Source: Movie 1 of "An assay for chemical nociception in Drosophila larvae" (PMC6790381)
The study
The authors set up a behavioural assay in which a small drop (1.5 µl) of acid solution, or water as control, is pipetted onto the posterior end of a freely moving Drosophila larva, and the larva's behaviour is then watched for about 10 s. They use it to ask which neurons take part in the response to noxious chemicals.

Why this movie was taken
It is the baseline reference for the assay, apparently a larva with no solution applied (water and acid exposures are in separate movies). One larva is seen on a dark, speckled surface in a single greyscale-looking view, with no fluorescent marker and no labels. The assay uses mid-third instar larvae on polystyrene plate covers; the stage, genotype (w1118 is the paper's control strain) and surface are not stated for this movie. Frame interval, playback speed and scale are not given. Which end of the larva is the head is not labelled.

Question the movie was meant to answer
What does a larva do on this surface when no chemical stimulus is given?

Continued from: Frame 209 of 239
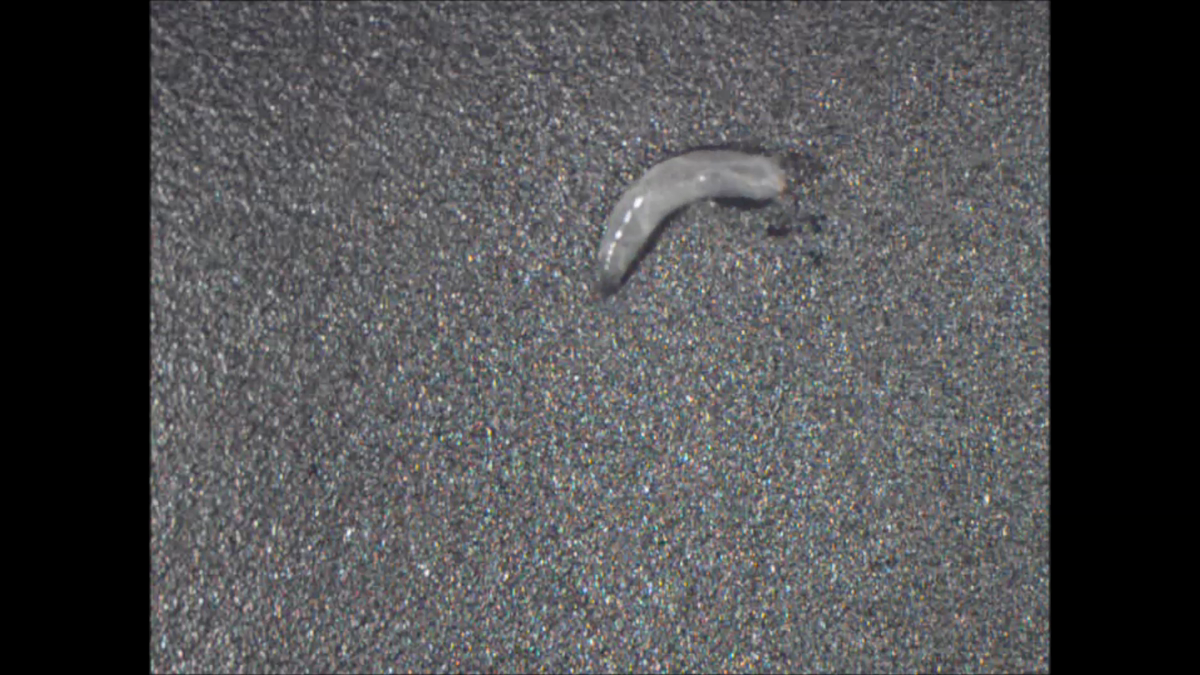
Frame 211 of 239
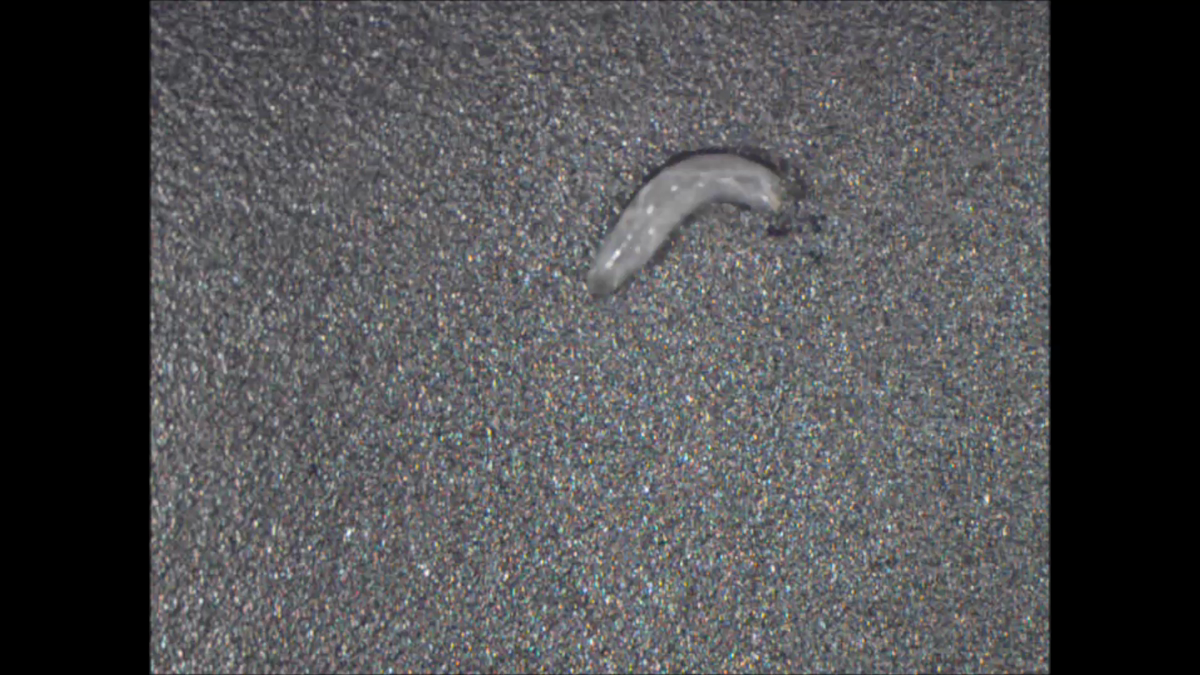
The larva shortens its front and redistributes its bend instead of starting a clear stride. The head changes from a slim, dark-tipped taper to a paler, blunter end, and the front segments thicken and straighten while the head tip hardly advances. The tail swings back toward the inside of the curve by about a tenth of body length, undoing part of its recent outward swing, so the bend now lies mainly in the rear half.

Front muscles have probably contracted on both sides and drawn in the head, perhaps lowering it onto the surface, while stronger shortening on the inner side pulls the rear round. Frame 185 showed a similar blunting with an inward tail shift, and a sweep followed, but no new head curl is visible here.

The bright beads move from the outer flank toward mid-body and a second row appears, and the shadow along the front's inner flank largely goes. Together these make a partial tilt plausible, but no sustained rolling is evident. The dark marks barely change.

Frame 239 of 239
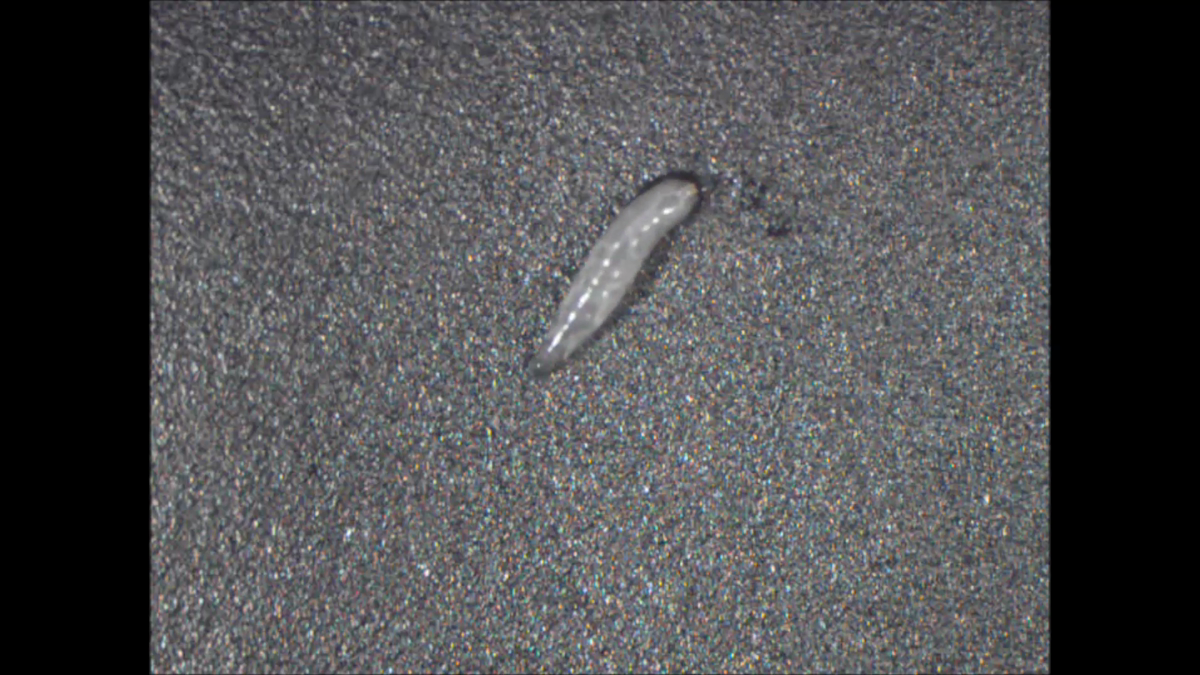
The larva resumes forward crawling along the heading of its fourth turn and straightens. The head first extends from its blunt shape while the tail is drawn up. The tail then swings outward, partly returns, and follows as the head makes a second reach. Overall, the head gains roughly two-fifths of body length and the tail about a third. The blunting at frame 211 therefore led into a stride, not a sweep, so head retraction alone does not predict a turn.

Bilateral contraction waves have probably replaced the one-sided shortening, with front segments re-extending under fluid pressure, though no complete wave can be followed. Dark, glistening patches remain where the tail lifts away, again fitting excreted or carried moisture; contact with it brings no evident escape.

Across the movie, apparently without acid, the larva alternates short runs with four followed head sweeps and no evident sustained rolling. Uncertain timing prevents measuring crawling speed or pauses.

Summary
A Drosophila larva crawls by passing muscle contraction along a fluid-filled, segmented body, with segmental motor circuits coordinating shortening, grip and release. It turns when one side of the front shortens more than the other. Here it begins almost straight (frame 1), then sweeps its head aside (frames 20–21) and crawls along that direction (frames 51–81). A second sweep (by frame 104) gives a new heading that it follows, with holds (frames 118–130). A third turn comes by frame 158 and is largely straightened by frame 184; a fourth, with the tightest bend, comes by frame 208. By frame 239 it crawls forward again, nearly straight. Each turn usually runs as head retraction, curl and reach, with the tail anchored; the rear then swings round and strides resume. Muscle and neural activity are inferred, and no complete contraction wave could be followed segment by segment. The frame interval is unknown and some frames seem repeated or skipped, so times are frame numbers only.

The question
Largely answered for this one animal. Apparently unstimulated, this larva alternates forward crawling (frames 51–81, 119–126, 211–239) with exploratory head sweeps (frames 20–21, 104, 158, 208), each followed by a new heading. Bends reach a broad C and almost a U, so bending alone would not distinguish a response to acid. What differs in the study's acid movies is that the larva holds a tight C while its body moves sideways; here every bend opens into lengthwise crawling, as it also does in the water movie. I saw no evident sustained rolling or escape crawling, although reflections leave small tilts uncertain and skipped frames could hide a brief event. One larva cannot show how often these behaviours normally occur. Uncertain timing rules out speeds and pause lengths. No pipette appears, and the small moist marks near the tail (a first one by about frame 70, larger ones from about frame 174) are far smaller than the wet area around the larva after a drop in the water and acid movies, so an applied assay drop is very unlikely.

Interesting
The larva makes all four turns toward the same side, rotating its heading by roughly 210° (compare frames 1, 81, 126, 184 and 239). This could reflect individual handedness, a light or odour gradient, or chance, which would give four matching turns about one time in eight. I am sure of the direction, not of a bias. Repeated trials with the plate and lighting rotated would test it.

The larva leaves dark, sometimes glistening patches where its tail has been (frames 70–116, 184, 239). Excretion is plausible, but carried moisture is possible too; confidence is low. Dyed food and close-up imaging of the anus could identify the source, and matter because added fluid might dilute acid.

The tail repeatedly swings outward after the head chooses a heading (frames 118, 158, 184, 208). The swing is fairly certain; loosened grip letting the body straighten is a guess. In second-instar larvae turning on agar, peristaltic waves bring the rear into line, and after large sweeps the first wave tends to start near the bend rather than at the tail (PMC3156121), so such waves are an alternative here. High-speed imaging of tail contact and muscle calcium would test both.

